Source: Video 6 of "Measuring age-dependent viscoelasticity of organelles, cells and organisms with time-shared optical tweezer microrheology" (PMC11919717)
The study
The authors use a single laser, switched rapidly between two optical traps, to push micrometre-sized beads and measure how stiff and how viscous materials are, including protein droplets, zebrafish cells and worm tissue. In some zebrafish cells they push a bead into the nucleus, and they check how cells fare after that procedure.

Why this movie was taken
It belongs to those checks and is paired with a movie of a cell with a bead inserted into its nucleus. The caption here mentions no bead insertion, so it is probably the comparison cell. Progenitor cells were dissociated from zebrafish embryos 4 h after fertilization and settled on a dish. The image is a single greyscale panel that looks like transmitted light; no fluorescent marker is mentioned. The printed clock runs from 00:00 to 37:40, most likely minutes:seconds, which gives about 10 s per frame over 227 frames. Scale bar 10 µm.

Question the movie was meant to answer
How do the shape and the visible internal structure of an isolated progenitor cell change over about 38 min, as a reference for cells with a bead in the nucleus?

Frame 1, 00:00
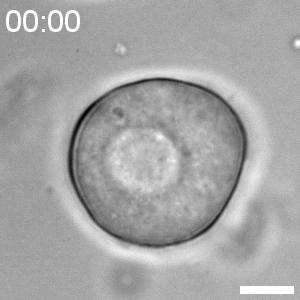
This is a single progenitor cell taken from a zebrafish embryo at about the sphere stage, now without the neighbours it would normally adhere to. Its shape is set by an actomyosin cortex under the plasma membrane, whose tension rounds the cell against its internal pressure, while the nucleus sits in cytoplasm crowded with organelles and maternal yolk stores. In the embryo, such cells have recently passed the mid-blastula transition: they transcribe their own genome, their division cycles have lengthened and become asynchronous, and some begin to bleb and move. The recording tests what such a cell does over 38 min, probably without a bead, including whether it stays in interphase or divides.

At the start the cell appears intact and in interphase. It is about 32 µm across, with a smooth, continuous edge and no blebs or furrow; its slightly uneven, rounded outline suggests a tensed cortex with mild local differences in tension or contact. The nucleus, roughly 13 µm wide and off-centre, has a distinct round border, so its envelope is probably still in place. Refractive-index differences give the contrast, making the surrounding cytoplasm granular; a darker inclusion between nucleus and cortex may be a yolk granule or vesicle. No bead is evident in the nucleus.

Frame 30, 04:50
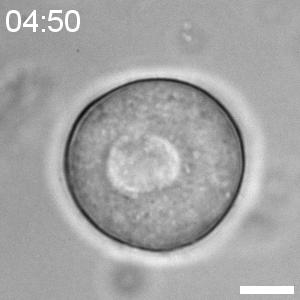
The cell is rounding up while its nucleus loses its even outline, a combination that fits the approach to mitosis but does not yet prove it. The flattened flank nearest the out-of-focus material bulges out gradually, leaving a nearly circular outline by 04:50. Probably cortical tension is becoming more uniform, either through early mitotic rounding or simply because a weak contact on that side has been lost.

The nucleus changes sooner: a notch appears in its border by 01:40, and the border stays uneven, giving a lobed, slightly flattened shape by 04:50. Its rim can still be traced over much of its circumference, so there is no clear sign of envelope breakdown. Microtubules pushing from a nearby centrosome could indent the envelope, as happens before division in other cells; a softer envelope or nuclear rotation could look similar. Chromosomes and a spindle are not resolved. Cytoplasmic granules keep shifting and passing through focus, so the interior remains mobile, and no blebs form.

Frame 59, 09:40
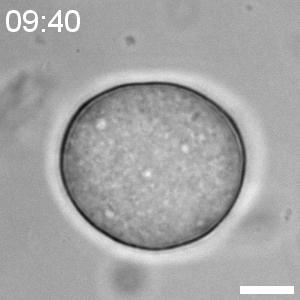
The cell has most likely entered mitosis: its nuclear envelope seems to break down between 06:30 and 07:20, strengthening the earlier suspicion of approaching division. The nucleus first becomes more deeply lobed, with gaps in its rim by 06:30. By 07:20 the rim is gone, leaving only faint patchy texture, and by 08:00 fine granular material fills the whole interior. In other cells, mitotic kinases such as CDK1 disassemble pores and lamina while microtubules help tear the membrane, letting nuclear and cytoplasmic contents mix. Nuclear drift out of focus is less likely, given the preceding deformation, the sharp cell edge and no return by 09:40.

A spindle is probably assembling, though neither it nor chromosomes can be resolved. Bright puncta near the former nucleus and elsewhere are probably vesicles or yolk granules. The cell also lengthens slightly, from nearly round to about 34 by 31 µm; this could reflect spindle-related cortical changes or ordinary tension fluctuations. No cleavage furrow has formed.

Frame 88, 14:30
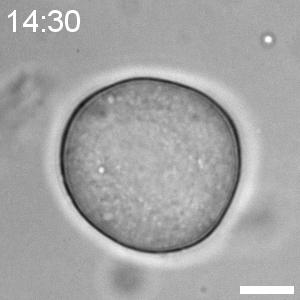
The cell is still probably in mitosis and has not begun to divide. No nuclear rim returns and no furrow forms, so the nucleus has now been invisible for about 7 min, which further weakens the idea of a brief drift out of focus.

From about 13:30 a central zone becomes smoother than the rest, and by 14:30 it is an elongated patch of roughly 17 by 9 µm with coarser granules mostly around it. A spindle could produce this, since its dense microtubules exclude yolk granules and larger organelles in other embryonic cells, and the lasting elongated form fits that better than a chance clearing. The zone has no clear border or poles, however, and chromosomes remain unresolved. Scattered bright granules still move and pass through focus, so the cytoplasm stays fluid.

The cortex deforms gently: the cell is longest near 10:30, at about 34 by 30.5 µm, then one flank flattens and a blunt corner forms beside it around 12:00 and rounds off by 13:40. Local actomyosin tension probably varies while the membrane stays attached, as no blebs appear. The cell ends about 33.5 by 31 µm, so the earlier lengthening was temporary and more likely a tension fluctuation than anaphase elongation.

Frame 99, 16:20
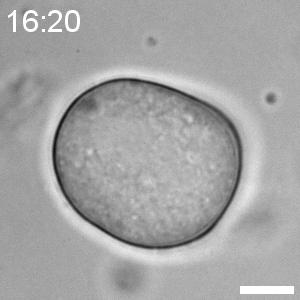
The cell is probably leaving metaphase and starting anaphase: over the last 20 s or so it lengthens and flattens on two opposite flanks, as dividing cells do just before a furrow forms. A blunt corner at about 15:20 softens, and the outline is still fairly round at 16:00. By 16:20 the cell measures about 35 by 29 µm, with two nearly straight sides facing each other across its short axis.

In other animal cells, signals from the anaphase spindle activate RhoA at the equator, where myosin II contracts the cortex while the more relaxed poles bulge. Paired flattening fits that pattern better than the earlier one-sided changes, but neither flank is clearly indented, so another tension fluctuation remains possible.

The smoother zone persists off-centre among coarser granules, and it now changes with the cell. It stays near 19 µm long until about 16:00, then reaches about 22 µm by 16:20, lying within roughly 30° of the cell's new long axis. An anaphase spindle that excludes organelles would lengthen in this way, although the zone's edges are diffuse. No nuclear rim has returned, and separating chromosomes cannot be resolved. The dark inclusion stays near the cortex while smaller granules keep moving.

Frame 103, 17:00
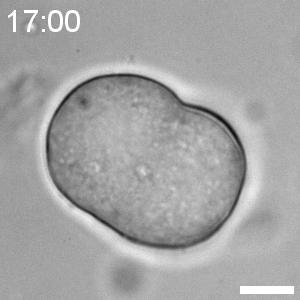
The cell has begun cytokinesis: a cleavage furrow is cutting in across its long axis, which settles the earlier doubt between anaphase and a passing tension fluctuation. One flattened flank dents slightly by 16:30, and the dent deepens steadily into a sharp notch by 17:00. The opposite flank stays almost straight until 16:50 and is only shallowly concave at 17:00. The waist narrows from about 29 to 26 µm, while the cell lengthens to about 37 µm as cytoplasm is pushed toward the poles.

In other animal cells, RhoA-driven actin and myosin II form the contractile ring at such a site. One-sided ingression probably means that contraction started unevenly, perhaps because the spindle lies nearer the leading flank or because contact holds back the other.

Both poles round out smoothly without blebs. The smoother zone stretches to about 24 µm along the division axis by 16:50, then thins where the furrow plane crosses it at 17:00. This leaves a large smooth patch in the future daughter with the dark inclusion and a smaller, weaker one in its sister, with centres about 17 µm apart. Organelle-poor regions around two separating halves of a spindle would look like this, which strengthens the spindle reading; no chromosome masses or nuclear rims can be seen.

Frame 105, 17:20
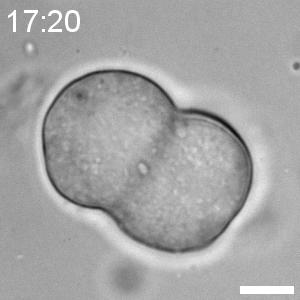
Cytokinesis has become two-sided, with the contractile ring now probably pulling around the whole equator. The flank that lagged is already indented at 17:10 and clearly notched by 17:20. Over these 20 s both sides advance by about 1.5 µm, so the early asymmetry looks more like a delayed start than lasting restraint by contact. The waist narrows steadily from about 26 to 23 µm.

A faint band joins the two notches at 17:10 and darkens by 17:20. It is probably the furrow's sloping surface above and below the focal plane, which suggests a ring-shaped constriction, although equatorial cytoplasm or midzone microtubules could contribute.

The ring displaces cytoplasm poleward, lengthening the cell to about 39–40 µm. The poles flatten slightly in places but do not bleb, so the polar cortex is accommodating the flow. A bright oval granule, probably a vesicle or yolk granule, lies near the division plane. Chromosomes and nuclear rims remain invisible.

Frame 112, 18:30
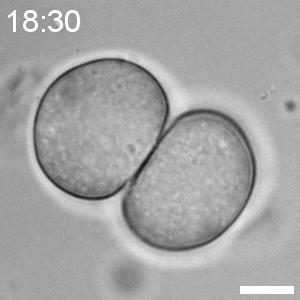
The contractile ring has cut most of the way through, and two daughters of similar size, each roughly 25 µm across, now round up on either side. The gap between the furrow tips falls from about 23 µm to 19 µm by 17:40, 16 µm by 18:00 and 12 µm by 18:30. The rate stays near 0.15 µm/s, so actomyosin is probably still contracting steadily about 2 min after ingression began.

The diffuse equatorial band sharpens into a dark line by 18:00, fitting furrow membranes drawing together. The daughters press together along it, so the remaining cytoplasmic bridge may be narrower than 12 µm; its closure cannot be judged here. As cytoplasm is displaced, the pair lengthens to about 42 µm.

Both outlines stay smooth and bleb-free, suggesting that each cortex accommodates this flow. The granule at the division plane disappears by 17:40, probably moved or out of focus. No nuclear rim has re-formed in either daughter.

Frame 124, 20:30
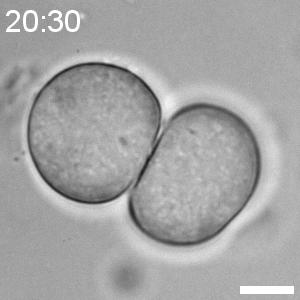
The daughters have probably finished most of their furrowing and are now held together by a flat contact, so the visible constriction no longer tracks the ring. At the earlier 0.15 µm/s, the 12 µm gap would have closed within about 80 s, yet roughly 10–11 µm of apposition remains at 20:30. By 19:30 two membranes with a thin space between them can be followed along part of it, so much of this line is two adjacent surfaces, not shared cytoplasm. A narrow bridge, or cadherin adhesion, could hold them together; neither is resolved, nor is abscission.

The daughter centres move apart by about 1 µm and the pair turns by several degrees, as cortical tension probably rounds each cell. The daughter carrying the dark inclusion is rounder, while its sister stays flattened at the contact. A small dark body persists near the contact in the first daughter, and a similar one appears in the sister from about 19:10. At 1–2 µm long they could be vesicles or yolk granules and cannot be called chromosomes. No nuclear rim has returned.

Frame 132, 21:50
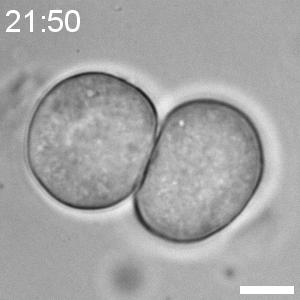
The daughters remain attached, and the one carrying the dark inclusion is reorganizing its interior, possibly as its nucleus starts to re-form. Its cytoplasm is fairly even at 20:30. From about 21:20 a faint curved band emerges in its middle, and by 21:40–21:50 it is a clear arc about 9 µm long. The arc bows toward the pole, with darker granular cytoplasm outside it and a smoother area on the contact side. A nuclear envelope assembling around decondensing chromosomes could produce such a boundary, but so could organelles gathered around the remaining spindle or aster. No closed rim is visible, and the sister shows no comparable arc.

The apposed membranes stay distinct along a straight contact that has not shortened, while the pair turns by roughly another 7°. Centre spacing barely changes, so separation has nearly stalled, probably because adhesion or a residual bridge holds the cells. The first daughter's flank beside the contact flattens slightly without blebbing. The small dark bodies fade or leave focus in both daughters, which favours mobile granules over chromosomes.

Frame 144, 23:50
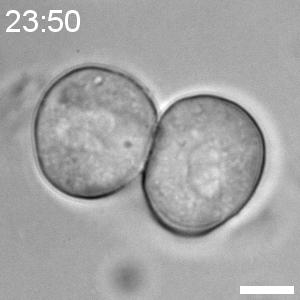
Both daughters are probably rebuilding their nuclei, which makes nuclear assembly a better explanation for the earlier arc than organelles gathered around an aster. In the daughter with the dark inclusion, the arc becomes scalloped by 22:50 and curves over two rounded compartments. These blend into a lobed central region by 23:50, with one rounded lobe about 4 µm across. The sister follows: a thin boundary appears around 22:50 and by 23:50 outlines much of an oval about 10 by 6 µm, elongated roughly parallel to the contact.

That orientation fits envelopes forming around a plate of separated chromosomes, some 6 min after probable anaphase. In early zebrafish embryos, chromosomes can first gain separate envelopes, called karyomeres, that then fuse; the lobes may reflect this, though neither chromosomes nor fusion is resolved.

The contact shortens by roughly a quarter, to about 10 µm, as the daughters probably round up under cortical tension, yet they remain attached. Abscission cannot be judged.

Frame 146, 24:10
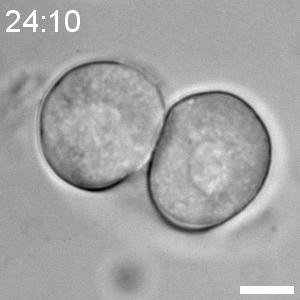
The daughters are probably tilting and shifting as one attached unit. The pair moves by about 1.4 µm, mostly in the last 10 s, while the surrounding debris stays put, and the cell centres remain about 21 µm apart, so the contact or a residual bridge still holds them. Meanwhile the first daughter's sharp edge thins on its free flank beside the contact, with a faint shadow just outside it, and its edge on the opposite side of the contact also blurs. Because both stretches change together as the cell moves, while its outline keeps its size of about 24 by 22 µm, part of the cell leaving the focal plane explains this best. A small bleb above or below that plane, where membrane has come away from the cortex or the cortex has weakened, remains possible but is less likely.

The sister's oval nuclear outline persists, supporting an assembled envelope. In the first daughter, only part of the lobed rim remains traceable amid coarser granules, more likely through movement or tilt than renewed breakdown. Its small dark body disappears too, as a mobile granule would.

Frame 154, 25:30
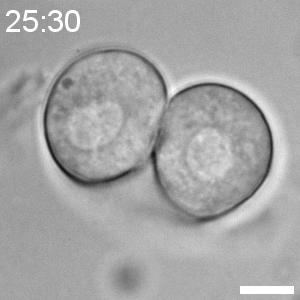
Both daughters are consolidating their nuclei, which strengthens the case that the envelopes had re-formed. In the sister, the narrow oval of about 7 by 10 µm rounds up to about 8.5 by 9.5 µm, mostly by widening, and its rim can be followed nearly all the way round. In other cells, import through new pores swells such a nucleus as chromatin decondenses. The first daughter's nucleus is again traceable by 24:40 and about 10 by 9 µm by 25:30. It keeps a notch between two broad lobes, as incompletely merged karyomeres might, although uneven envelope growth would look similar.

The suspected bleb is not supported: the first daughter's free edge blurs broadly outward until about 24:50, then sharpens into a smooth curve, so rolling or tilting is likelier. The dark inclusion reappears at 24:40 and travels about 5 µm along the cortex away from the contact, probably carried by this rolling or by cytoplasmic flow. The contact stays about 10 µm long, so the daughters remain attached.

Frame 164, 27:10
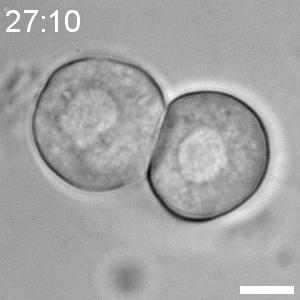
The daughters are settling into interphase as an attached pair, and their contact has begun to widen again. It grows gradually from about 10 to 13 µm while the cell centres stay about 21 µm apart, so the earlier shortening was not the start of separation. Cadherin adhesion spreading after division, with cortical tension falling at the contact, would explain this. However, the first daughter also rolls, so a wider part of the contact may simply have entered focus; its free edge blurs and re-sharpens, and its dark inclusion fades from view by 26:20.

Both nuclei keep traceable rims. In the first daughter, the notch facing the free cortex smooths by about 26:40, leaving one broad rounded lobe with a narrower bulge on the opposite side. This fits envelope remodelling or lobes merging, although rotation could hide the notch. The sister's nucleus grows little, to about 9 by 10 µm, so its fastest visible expansion appears to be over. A slight shoulder on the first daughter's far cortex at 27:10 suggests uneven tension; neither cell blebs.

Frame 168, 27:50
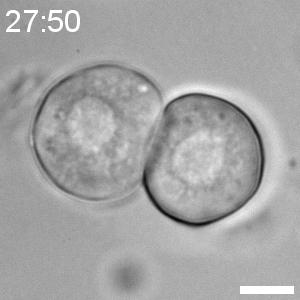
The daughters appear to be tightening their partnership rather than separating. Their centres draw together from about 21 to 20 µm, while the visible contact lengthens by a micrometre or so. The closer spacing favours spreading adhesion, probably through cadherins, as one cause of the wider contact. Rolling still complicates this reading: the first daughter's free edge near the contact thins and gains a faint outer band from about 27:20, and the two membranes seem to overlap at that end.

The first daughter also evens out its cortex. Its far shoulder rounds off, a brief flattening beside the contact fades by 27:40, and the outline is nearly circular at 27:50, so the uneven tension was short-lived.

Its nucleus now looks like a single oval of about 9 by 10 µm, without the narrower bulge. Continued lobe merging could explain this, but so could rotation. The sister's nucleus keeps its size, though its rim softens, probably through slight focus drift. A bright granule, likely a vesicle or yolk granule, enters focus near the contact in the first daughter.

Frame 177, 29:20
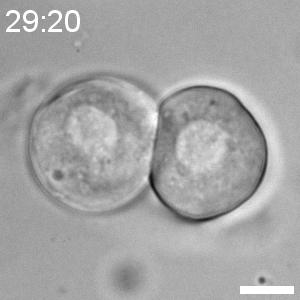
The daughters are rolling against each other as an attached pair, while the sister's cortex begins to deform locally. The line between their centres turns by about 11°, and the overlapping membranes resolve into one nearly straight boundary about 14 µm long. The centres lie about 20.5 µm apart, having moved out by only about half a micrometre, so the earlier approach is partly undone; with the cells rolling, so small a change may be projection of a tilted pair as easily as tightening adhesion. The contact persists, consistent with cadherin adhesion or a residual bridge, and its visible length also depends on tilt.

The first daughter's edge blurs while its dark inclusion sharpens and shifts several micrometres along the cortex, as rolling would cause. Its nucleus regains a narrowing extension toward the sister, suggesting that rotation had hidden an uneven shape.

The sister's nucleus is round, about 9 µm across, and its rim is clearer without obvious growth. Between 29:00 and 29:20 its free flank flattens beside a blunt corner, probably through uneven actomyosin tension; no distinct bleb forms.

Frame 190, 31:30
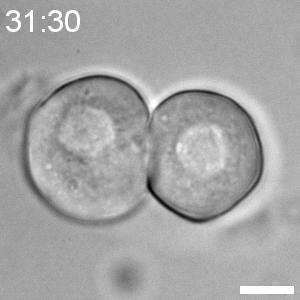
The first daughter has become mechanically active, pushing out a broad bulge on its free flank beside the contact and then partly drawing it in. That flank returns to focus by 30:50, rises into a smooth, blunt peak at 31:10, and settles about 1.5 µm lower into a wide dome by 31:30, leaving a slight shoulder away from the contact. Uneven actomyosin tension or a broad bleb could drive this; isolated fish blastomeres are known to bleb. Rolling adds to the apparent shape change, and membrane detachment cannot be seen.

The sister's flattened flank rounds off, but its blunt corner sharpens by 30:20, smooths by 31:10 and returns by 31:30, suggesting repeated local contraction or a resisting attachment.

The first nucleus loses its extension and becomes nearly round, about 10 by 9 µm, from 30:50 onward. Lobe merging is again plausible, though rolling still shifts the dark inclusion. The sister's nucleus stays about 9 µm wide, with bright granules, probably vesicles or yolk, now around its rim. The contact persists.

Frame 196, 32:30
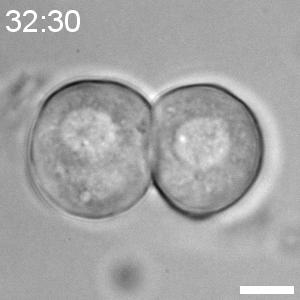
The first daughter is relaxing its broad bulge rather than drawing it into a further blebbing cycle. The dome sinks steadily and by 32:30 is a nearly flat flank, about 0.7 µm lower, with a blunt shoulder on the side away from the sister. Contractile recovery of that cortex could do this, but rolling contributes: the cell's opposite edge sharpens as it comes into focus, and a vesicle-like inclusion shifts about 3 µm.

The sister's corner keeps changing, blunting at 32:00, returning at 32:20 and smoothing by 32:30, while a doubled edge there suggests a shallow cortical bulge at another depth. Fluctuating actomyosin tension now fits better than a fixed attachment.

The sister's nucleus holds its size at about 9.5–10 µm across, so no import-driven swelling is detectable over this minute. A bright granule at its contact-facing edge comes to lie just inside its outline, probably because rotation or movement places it above or below the nucleus. The first nucleus keeps its size with a softer rim, and the contact remains about 14–15 µm long.

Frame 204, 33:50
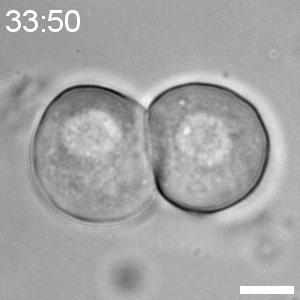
The daughters' cortices remain active, but the deformations relax within a minute or two, so they look like fluctuating tension rather than a new blebbing cycle. In the first daughter, the flank beside the sister draws in by 1–2 µm, mostly after 33:20, leaving a nearly straight slope next to the contact and a rounded peak farther away. Local actomyosin contraction is plausible, but its edge thins there and the contact line tilts by several degrees, so rolling contributes. A vesicle-like inclusion on that cell's far side vanishes between 33:20 and 33:40, as rotation or cytoplasmic flow would cause.

The sister's corner is sharp at 33:00–33:10, then smooths by 33:50 as the cell becomes slightly rounder, with its short axis about 0.7 µm wider. That again weakens the case for a fixed attachment.

Both nuclei stay near 10 µm across, with no clear swelling. The first's is now a smoother, wider oval, though rotation could explain this. The contact stays about 14–15 µm long, so the pair remains together.

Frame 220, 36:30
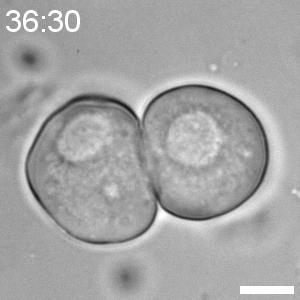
The first daughter's cortex is contracting unevenly again and may have started a shallow bleb. The cell grows longest along the contact, to about 27 µm, between about 34:40 and 36:10, although its far edge comes into focus as it does so and tilt explains part of this. Its outer side then pushes out by about 1 µm within 20 s, between 36:10 and 36:30, forming a blunt corner between two straight flanks. The flank beside the sister is a straight slope at 36:00, then swells into a dome with a second line about 1–2 µm inside its edge. Membrane lifted off a remaining actin cortex could give this pair of lines; so could cell edges at two depths.

Its nucleus becomes a smoother oblique oval and lies closer to the domed flank, perhaps pushed by cytoplasmic flow or moved by rotation. The sister stays rounded; her nucleus now has an even, nearly circular rim, as expected of a complete interphase envelope. It measures slightly more across, about 10.1 instead of 9.6 µm; import-driven growth could do this, but her whole outline widens in this plane too, so a changed focal level may be the reason. The rim's bright granule is gone by 35:10, so it was probably a mobile organelle. The contact persists at about 15 µm.

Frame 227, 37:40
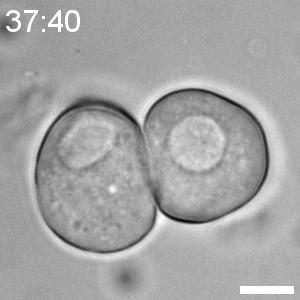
The recording ends with two intact interphase daughters whose cortices are still shifting. In the first daughter, the blunt outer corner softens from about 36:50 and is gone by 37:20. The cell narrows by about 1.5–2 µm across that side and lengthens about 1 µm along the contact, perhaps as cortical tension evens out and displaces cytoplasm, although rolling contributes. The suspected bleb loses support: the domed flank settles toward a slope, yet its doubled line remains as the outer edge blurs, so a tilted cell margin is likelier than detached membrane.

The sister goes the other way, with a free flank straightening beside a blunt corner by 37:40, again probably through local actomyosin tension.

Both nuclei keep traceable rims without clear swelling, about 14 min after their outlines reappeared, and the contact stays about 15 µm long. This isolated cell therefore completed division and rebuilt nuclei, with around 16 min between envelope loss and return; abscission remains unresolved.

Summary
An isolated zebrafish progenitor divided once and returned to interphase. At 00:00 it was about 32 µm across, rounded by its cortex, with an off-centre nucleus about 13 µm wide. The nucleus became lobed, and its rim disappeared between 06:30 and 07:20, probably through envelope breakdown. By 14:30 organelles had cleared from an elongated zone of about 17 by 9 µm, probably the spindle region. This zone and the cell lengthened together by 16:20, probably at anaphase, and the zone was parting into two by 17:00. A furrow cut in from one side by 17:00 and from both by 17:20, closing at about 0.15 µm/s, as expected of an actomyosin ring. From about 20:30 two daughters were joined by a flat contact. Nuclear outlines returned around 22:50–23:50, lobed in one daughter and oval in its sister, then rounded to about 10 µm, probably through nuclear import. Until 37:40 the daughters stayed attached and changed shape, probably through fluctuating cortical tension, while the pair turned by about 44° from 18:30.

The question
The movie answers clearly for this cell, but only partly as a reference. The cell stays intact, changes from one rounded cell (00:00) to a furrowed one (17:00), then to two attached daughters (23:50–37:40). Inside, the nucleus is distinct at 00:00, absent at 17:00, partly outlined at 23:50 and clear in both daughters at 29:20 and 37:40. Granules move throughout. About 9.5 min separate nuclear loss from the first furrow dent, and roughly 16 min separate loss from return. The paired movie of a cell with a bead in its nucleus shows the same sequence: its nucleus is lost at about 04:00, it furrows by about 15:30 and central nuclear regions return around 23:00–23:30. Its daughters, however, form large blebs from about 20:00, whereas these remain rounded without clear blebs. With one cell of each kind, that difference cannot be assigned to the bead. One focal plane without chromosome or membrane markers also leaves chromosome segregation and abscission unknown.

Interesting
First, nuclear size may scale with cell size. Nuclear width falls from about 13 to 10 µm while cell diameter falls from about 32 to 24–25 µm, so both volumes roughly halve if spherical. In frog embryos, nuclei also shrink as cells do (PMC10260010, PMC5554259), and limiting cytoplasmic import factors could set this. However, a nucleus about to divide is compared with young ones, and the sister's width still rises from about 9.4 µm (27:10) to 10.1 µm (36:30). Confidence is low to moderate; three-dimensional volumes with a nuclear-import reporter, after changing cytoplasmic volume or importin levels, would test it.

Second, the furrow starts on one side (17:00), the other following within about 20 s. The spindle may lie off-centre, or substrate contact may delay one flank, as adhesion does in HeLa cells (PMC4949487). Uneven signalling in the ring itself is another option, as anillin provides in worm zygotes (PMC12013513). The asymmetry is clear, its cause uncertain. Imaging microtubules, active RhoA, anillin and myosin on adhesive and non-adhesive dishes would separate these.

Third, the daughter contact shortens to about 10 µm (23:50), then reaches about 15 µm (37:40), while the cell centres stay 19–21 µm apart. Cadherin adhesion, which lowers tension at contacts in other cells (PMC3722483), may spread as post-mitotic tension falls, though rolling could expose a wider plane. Confidence is low to moderate; test with volumetric membrane imaging, cadherin depletion and a midbody marker.

